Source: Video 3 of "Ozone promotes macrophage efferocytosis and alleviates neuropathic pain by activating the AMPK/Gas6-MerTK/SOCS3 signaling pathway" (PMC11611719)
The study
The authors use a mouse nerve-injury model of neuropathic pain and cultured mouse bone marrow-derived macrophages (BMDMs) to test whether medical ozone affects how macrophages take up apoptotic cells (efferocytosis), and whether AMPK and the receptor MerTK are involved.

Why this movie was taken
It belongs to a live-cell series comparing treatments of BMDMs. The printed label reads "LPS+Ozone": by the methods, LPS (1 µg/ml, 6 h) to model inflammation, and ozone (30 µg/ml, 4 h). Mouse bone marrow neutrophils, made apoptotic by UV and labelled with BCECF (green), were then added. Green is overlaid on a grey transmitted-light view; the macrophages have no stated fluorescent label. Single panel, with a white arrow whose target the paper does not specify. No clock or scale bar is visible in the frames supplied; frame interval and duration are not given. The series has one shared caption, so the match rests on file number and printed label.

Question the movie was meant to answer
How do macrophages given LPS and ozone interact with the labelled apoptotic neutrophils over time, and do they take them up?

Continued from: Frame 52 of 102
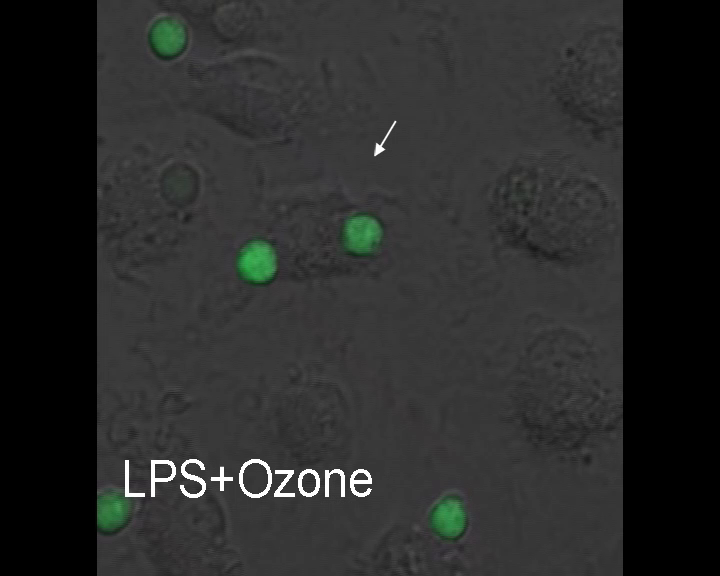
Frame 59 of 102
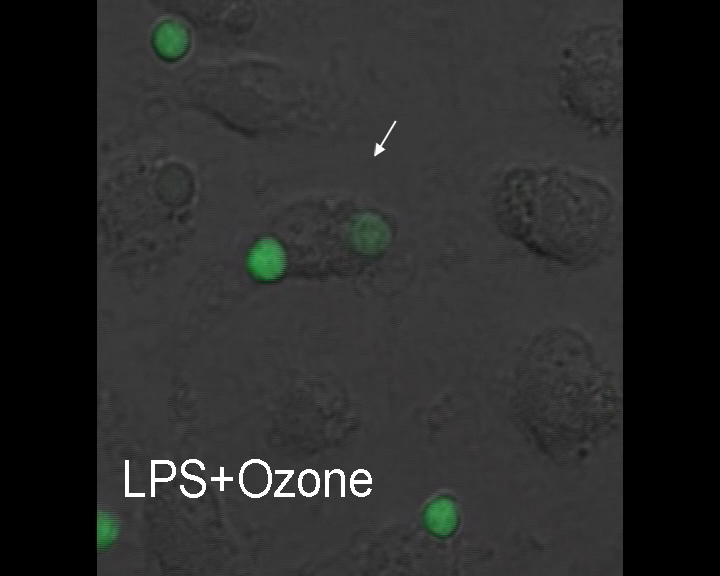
The macrophage at the arrow now gives the clearest case for uptake so far. Its outline shows as a compact, domed body, and the corpse at its arrow end dims modestly before losing more than half of its BCECF in the last step. The corpse stays round, but its crisp edge softens into a mottled disc, and a dark margin, apparently the macrophage's outline, continues around its outer side. A phagosome that has sealed and is acidifying, probably by V-ATPase proton pumping and lysosome fusion, would explain both the quenching and the softened edge.

The final drop resembles the abrupt loss in the neutrophil pair, so leakage remains possible, as does a vertical shift of this corpse alone. Cup closure was not seen.

The middle neutrophil stays bright and sharp-edged at the opposite end, shifting slightly inward, which suggests it is still surface-bound. That contrast argues against bleaching or a general focus change. The uppermost ghost and the other macrophage's residual specks change little.

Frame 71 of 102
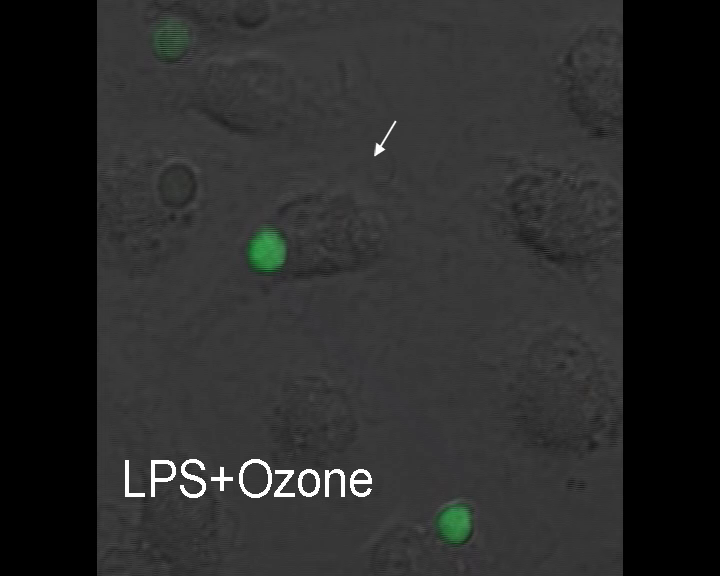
The macrophage at the arrow now shows the nearest thing to wrapping in this movie so far. At frame 61 a thin curved fold stands out beyond the outer side of the dimming corpse, continuous with the cell's edge, and in the next frame only a close rim remains around it. A macrophage lip closing over the corpse fits best; a bleb from the dying cell would look similar, and the fold is clear in one frame only. BCECF falls to almost nothing within the same few frames, as expected if the new phagosome acidifies, though leakage could also empty the corpse. The corpse does not disappear with its dye. It turns mottled, and a rounded, granular lobe of about its size can still be made out at that end of the cell in several later frames, so breakdown is at most partial.

The uppermost corpse, equally dye-free, remains a smooth, sharply rimmed disc, which favours a leaky, undigested ghost but does not exclude a quenched corpse inside a phagosome. The surviving partner in the pair beyond it fades sharply over the last few frames and loses its crisp rim; rupture, focus or quenching could each do this.

The middle neutrophil stays bright at the arrow macrophage's opposite end, so prolonged contact still has not led to visible uptake. The other macrophage's residual specks are almost gone, but an oval outline remains at the flank where that corpse faded.

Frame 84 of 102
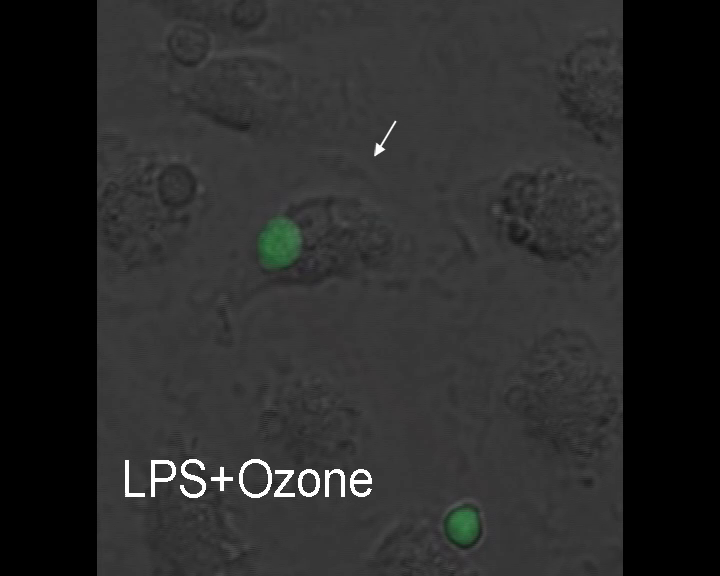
The middle neutrophil, long held at the arrow macrophage's edge, changes state. Over about five frames it broadens by roughly a fifth in area and shifts inward over the granular cytoplasm, then slowly dims while staying enlarged. Swelling as its membrane begins to fail, or flattening as the macrophage pulls it in, could produce this. Its dimming is not specific: its total BCECF falls by about a fifth, while the compact neutrophil far below falls by about a third over the same frames, so bleaching, a focus change or slow leakage probably contributes to both. The change of shape and place is therefore better evidence than the signal. A faint macrophage margin now extends outward beneath it, which fits early wrapping, but no rim closes around its outer side.

At the arrow end of the same cell, a round body about as wide as the first corpse becomes distinct where that corpse lost its dye, probably the corpse inside a large phagosome. At the other macrophage, a dark-rimmed oval, with a smaller round body beneath it, likewise appears at the flank where its corpse faded. Both fit undigested remains, although vacuoles are possible.

The last of the pair beyond the uppermost ghost quickly loses its remaining BCECF, leaving a crisply rimmed round body. Leakage fits better than digestion here; its softened rim was probably focus. The uppermost ghost also persists intact as neighbouring granular cytoplasm becomes clearer, so contact is possible but dye loss alone still does not show uptake.

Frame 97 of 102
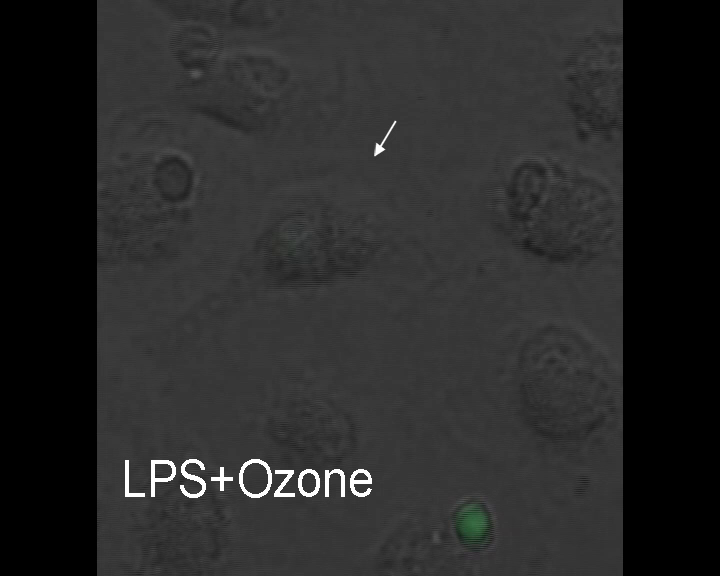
The arrow macrophage has probably taken in its second corpse, the middle neutrophil, after holding it at its edge for most of the movie. The corpse first swells or flattens further and moves in over the cell body. Around frames 94–95, while it is still visibly labelled, the macrophage's dark outline already runs around its outer side. It then loses its remaining BCECF within about four frames. Enclosure before dye loss fits a sealed phagosome that then acidifies. Swelling and membrane rupture could also empty it, but the uppermost ghost still keeps a crisp rim nearby, whereas no rim can be followed here. The cell looks softer now, so local defocus may hide a remnant, and the moment of closure was not seen. The compact neutrophil far below loses about a third of its signal across this interval but shows no such collapse at these frames, so general bleaching cannot explain the sudden step.

The round body at the cell's arrow end, where the first corpse lost its dye, remains visible, which fits a phagosome still holding its cargo. At the other macrophage, the rimmed, dye-free oval body at the margin grows more distinct; it could be a vacuole or an undigested corpse.

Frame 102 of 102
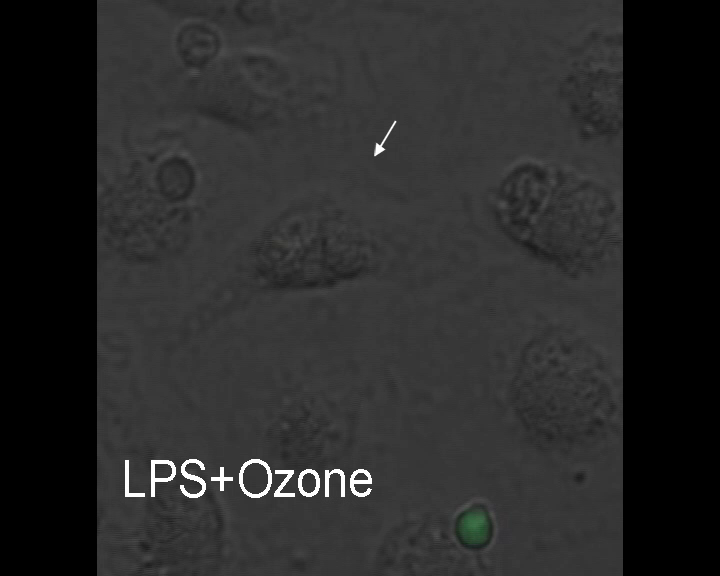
The arrow macrophage loses the last trace of BCECF from its second corpse, while its sharply bounded, granular cell body stays intact. Final quenching and digestion in a phagosome fit this best, though dye leakage is still possible. The round body at its arrow side, where the first corpse lost its dye, is still there, bounded by a curved dark edge and about as wide as a bright corpse was. A pale, rounded area with a dark spot, probably the nucleus and its nucleolus, lies in the other half of the cell, so the round body is most likely a large phagosome. The first corpse has then lost its dye well before it has been dismantled.

The uppermost ghost keeps its rim beside granular macrophage cytoplasm; a curved membrane fold appears near it only briefly, without visible capture. The other macrophage's oval body alternates between smooth and mottled as focus varies, so its identity stays open. The compact neutrophil far below, though dimmer than before, changes little over these last frames. Overall, uptake looks probable for some corpses, but cup closure was never followed from start to finish, and this movie alone cannot show that ozone, AMPK or MerTK drove it.

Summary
Macrophages bind dying neutrophils, and in other work they wrap them with actin and digest them in acidifying phagosomes. BCECF can lose signal through acid quenching, but also through leakage. No clock is shown, so times are frame numbers.

In frames 1–11 the neutrophils stretch, form lobes and retract; most are compact by 14–18. Between about 12 and 23, a round corpse at the macrophage to one side of the arrow cell and the uppermost corpse lose most of their dye in parallel. The first becomes faint specks inside the cell border by 52; the second stays a smooth, rimmed disc. The arrow macrophage carries two corpses at opposite ends. The arrow-side one dims slightly to 58, then loses nearly all its signal by 62, with a curved fold beyond its outer side at 61. A round body of its size is still seen at that end until 102. The other corpse broadens and moves inward from about 77 and loses its dye abruptly at 92–96, with the cell's outline already around it. The pair beyond the uppermost corpse lose dye at 32–36 and 68–74, leaving rounded bodies. One distant neutrophil keeps signal to the end, though it loses about half after 76.

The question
The movie answers partly. Macrophages given LPS and ozone hold neutrophils for long periods and probably take some up. The arrow macrophage is the strongest case: two bright corpses sit at its ends in frame 52, and both are dye-free within a continuous outline in 102, with the steep losses at 58–62 and 92–96. The neighbouring macrophage gives a second probable case (14–52). Uptake is not proven, because no cup is followed to closure and leakage or focus can also remove signal. In sister movies, the one neutrophil at an LPS-only macrophage stays bright and attached for all 90 frames, while with saline or ozone alone corpses at the arrow macrophage lose their dye. This is the pattern the authors would expect, but with one field each it cannot establish an effect of ozone, AMPK or MerTK. In the ozone-only movie a neutrophil away from any macrophage also fades, so dye loss without uptake does occur.

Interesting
Neutrophils remodel strongly early, then round up (1–18). Some may have still been viable and motile, or this may be apoptotic blebbing or pulling by macrophages. The shape changes are clear; their cause is uncertain. Imaging neutrophils without macrophages, with annexin V, a viability dye and ROCK or caspase inhibitors, would separate these.

The arrow macrophage's two corpses lose their dye more than 30 frames apart, despite long contact with both. Tethering and engulfment may be separate steps, or the first meal may delay the second. I am confident of the order but not of the mechanism. Macrophage membrane and actin reporters with pHrodo-labelled corpses, with and without MerTK blockade, would time binding, closure and acidification.

Dye loss comes well before loss of form. Rimmed or rounded, dye-free bodies persist both beside macrophages (43–102) and, probably, inside the arrow macrophage (82–102), and a likely engulfed corpse and a likely ghost fade on the same time course. BCECF loss alone would therefore overestimate efferocytosis and say little about digestion. Leakage in some corpses is fairly likely; failed clearance is a guess. Propidium iodide, an acid-stable corpse label and longer three-dimensional imaging would test both.

